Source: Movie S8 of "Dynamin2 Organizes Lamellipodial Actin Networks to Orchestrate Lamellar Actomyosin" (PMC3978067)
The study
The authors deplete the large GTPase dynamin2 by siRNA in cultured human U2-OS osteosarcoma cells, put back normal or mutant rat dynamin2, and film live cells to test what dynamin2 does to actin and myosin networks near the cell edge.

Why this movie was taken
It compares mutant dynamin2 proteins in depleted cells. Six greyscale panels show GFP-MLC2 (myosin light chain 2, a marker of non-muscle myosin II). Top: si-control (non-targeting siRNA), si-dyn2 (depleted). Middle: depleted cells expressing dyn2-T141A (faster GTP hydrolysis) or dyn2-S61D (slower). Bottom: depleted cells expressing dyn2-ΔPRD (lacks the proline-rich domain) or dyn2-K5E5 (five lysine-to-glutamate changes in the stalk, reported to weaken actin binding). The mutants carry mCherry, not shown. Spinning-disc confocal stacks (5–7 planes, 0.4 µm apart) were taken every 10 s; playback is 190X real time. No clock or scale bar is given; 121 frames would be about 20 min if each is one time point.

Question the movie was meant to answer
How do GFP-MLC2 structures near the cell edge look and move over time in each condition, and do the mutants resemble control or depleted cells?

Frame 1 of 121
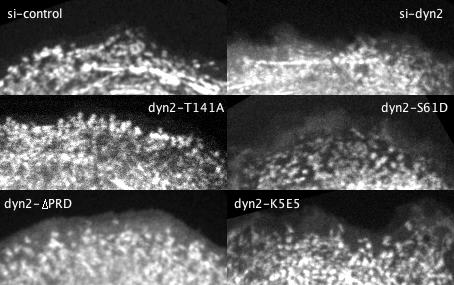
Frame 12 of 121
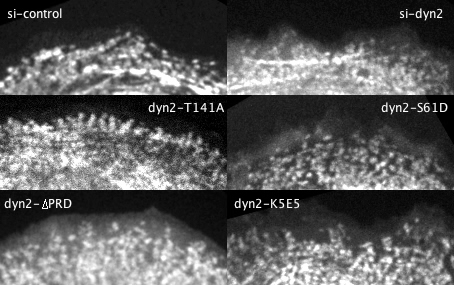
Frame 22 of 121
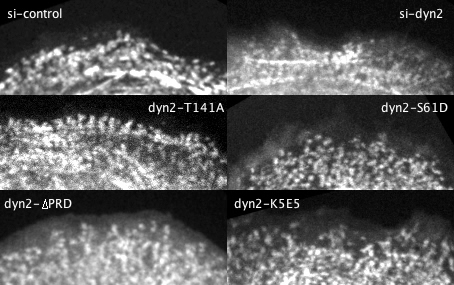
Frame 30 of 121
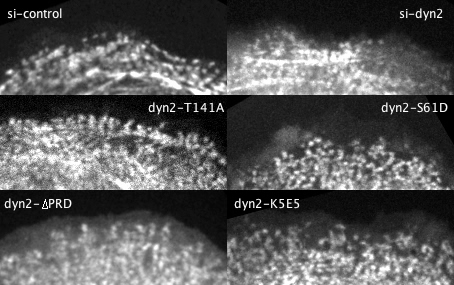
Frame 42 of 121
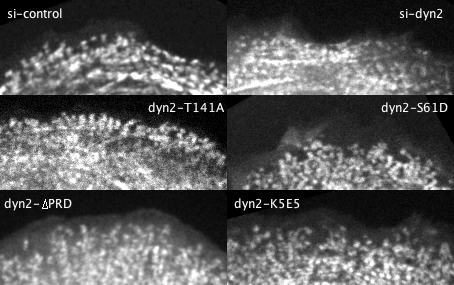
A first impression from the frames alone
Evenly spaced, almost immobile radial myosin columns at the margin of the T141A cell. Seen: myosin clusters line the margin as a comb of short columns perpendicular to the edge (clear at frames 7-45), turn into compact spots around frames 52-65, and form columns again around 73-90 and 110-121. The typical spacing stays similar while length, brightness and exact positions change. No other panel shows such a regular row for so long. Known: radial (dorsal) actin bundles and their adhesions line U2-OS edges and normally carry little myosin toward their tips. Inference: faster GTP hydrolysis may let myosin load onto, or stay trapped at, radial bundles or adhesions, so myosin is held before it can be handed to transverse arcs. Strong contrast and noise in this panel, and one cell only, limit confidence.

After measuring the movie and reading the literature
Slow marginal myosin comb, not proven T141A-specific
One cell with fast-cycling dynamin2 shows a row of short, slow-moving myosin columns behind its front edge, but the spacing is no more regular than spots that cannot overlap, and equally slow lanes occur in another control cell, so a mutant-specific trap is not shown.

What cannot be tested comes first. There is one T141A myosin cell, no wild-type-rescue myosin movie, and no actin or adhesion channel in this cell. Neither the cause nor the specificity of the pattern can be established here.

The row is real. It persists through the movie, is clearest on the bulge at frames 7-45, and sits behind a faint lamellipodium that the contrast nearly hides. Its clusters are elongated inward (1.67 against 1.20 and 1.26 in the two control cells), but so are those in K5E5, ΔPRD and the depleted cell of Movie S1: 4 of 8 cells in all. Noise does not create this.

"Evenly spaced" is weak. Bulge gaps are 9-12 px, whole-edge gaps 7-24 px. T141A is the most regular cell in only 6 of 21 sampled frames, and random spots that cannot overlap are as regular.

"Almost immobile" is partly right. Of 27 long-lived lanes, 13 move clearly inward, 10 are nearly still and 4 move outward, median 0.20 px/min; the Movie S8 control has 15 of 18 inward, median 0.83. But the Movie S1 control has only 6 of 15 inward, median 0.05, and T141A does not differ from it or from either depleted cell. Area-averaged flow in the bulge is faster, 0.45-0.91 px/min, and the order of cells changes in the edge frame. Slow lanes are therefore seen, but are not distinctive. The column-spot-column cycle is a modest fluctuation.

My preferred account is densely packed nascent myosin behind a nearly still edge, keeping lateral position while moving inward slowly and unevenly, with neighbouring or merging clusters reading as columns. Serial arrival in a lane is only suggested: 31 events forward, 21 in the reversed movie, 4 in a static null. Trapping on radial bundles is not excluded, but nothing here supports it specifically: in the two Movie S1 cells myosin and α-actinin avoid each other along the edge, and the one T141A cell with α-actinin shows no matching comb.

The paper already reports merging and misshapen puncta without dynamin2 and irregular flow in T141A cells in this movie; it plots faster, not slower, average arc flow for T141A. None of Figs 1-5 shows the comb. What remains new is a description of one cell. Myosin with actin and paxillin in many T141A and wild-type-rescued cells would settle it.

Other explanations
(1) Myosin held on radial bundles or adhesions because of T141A. For: lanes fixed for minutes; 14 of 27 lanes not clearly inward; slower than the S8 control (p=0.003); lanes the most persistent of 8 cells. Against: S1 control lanes equally slow (9 of 15 not inward; p=0.64), and neither si-dyn2 cell differs; MLC2 and α-actinin anticorrelate along the edge in the S1 cells (r -0.34, -0.11; null SD 0.06, 0.05); no matching α-actinin comb in the one T141A cell of S9. Not excluded: 0.15.
(2) Cell-to-cell variation in edge speed and myosin expression, unrelated to the mutant. For: n=1; the two control cells differ from each other as much as T141A differs from one of them. Against: both controls have rounder clusters. 0.22.
(3) Display or noise artefact. For: harsh contrast and highest noise (frame difference 16.7 against 5.3-7.6). Against: structures persist, and added noise does not create elongation. 0.03.

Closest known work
PMC3978067 (source, opened) is the nearest: same cell and movie; nascent MLC2 puncta near the lamellipodium-lamellum boundary, merging and misshapen puncta, irregular T141A flow. Left as new: only the description and measurement of a dense, slow, column-like marginal row in one T141A cell. PMC3396643 (opened, one passage): concave arcs and mainly radial thin bundles with focal complexes during recovery after inhibitor washout; no dynamin, and no fixed myosin row in that passage. PMC7109629, PMC11335285, PMC7365473 (not opened, search openings only): stacking or concatenation of myosin II filaments, other proteins or theory. The search for T141A with actin or myosin returned no paper on this mutant's myosin pattern.

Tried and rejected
My first draft said the myosin moves at nearly the control rate like a conveyor; the per-lane test does not bear that out for long-lived lanes, so it was withdrawn. A check's edge trace failed and its numbers are discarded (redone). A check's edge-anchored speeds are superseded. A check returned nothing and was redone as a check, whose depth-20 values are biased and unused. Edge tracing is poor in parts of the S61D and S8 si-dyn2 panels, so their lane values are weak. S1 control's edge advances during frames 43-121 (about 0.5-1.1 px/min), which may contribute to its slow lab-frame lanes: in the edge frame its lanes run at 0.74 against 0.42 in T141A and 0.35 in S8 control. The order of cells therefore changes with the reference frame. Speeds were not converted to µm.

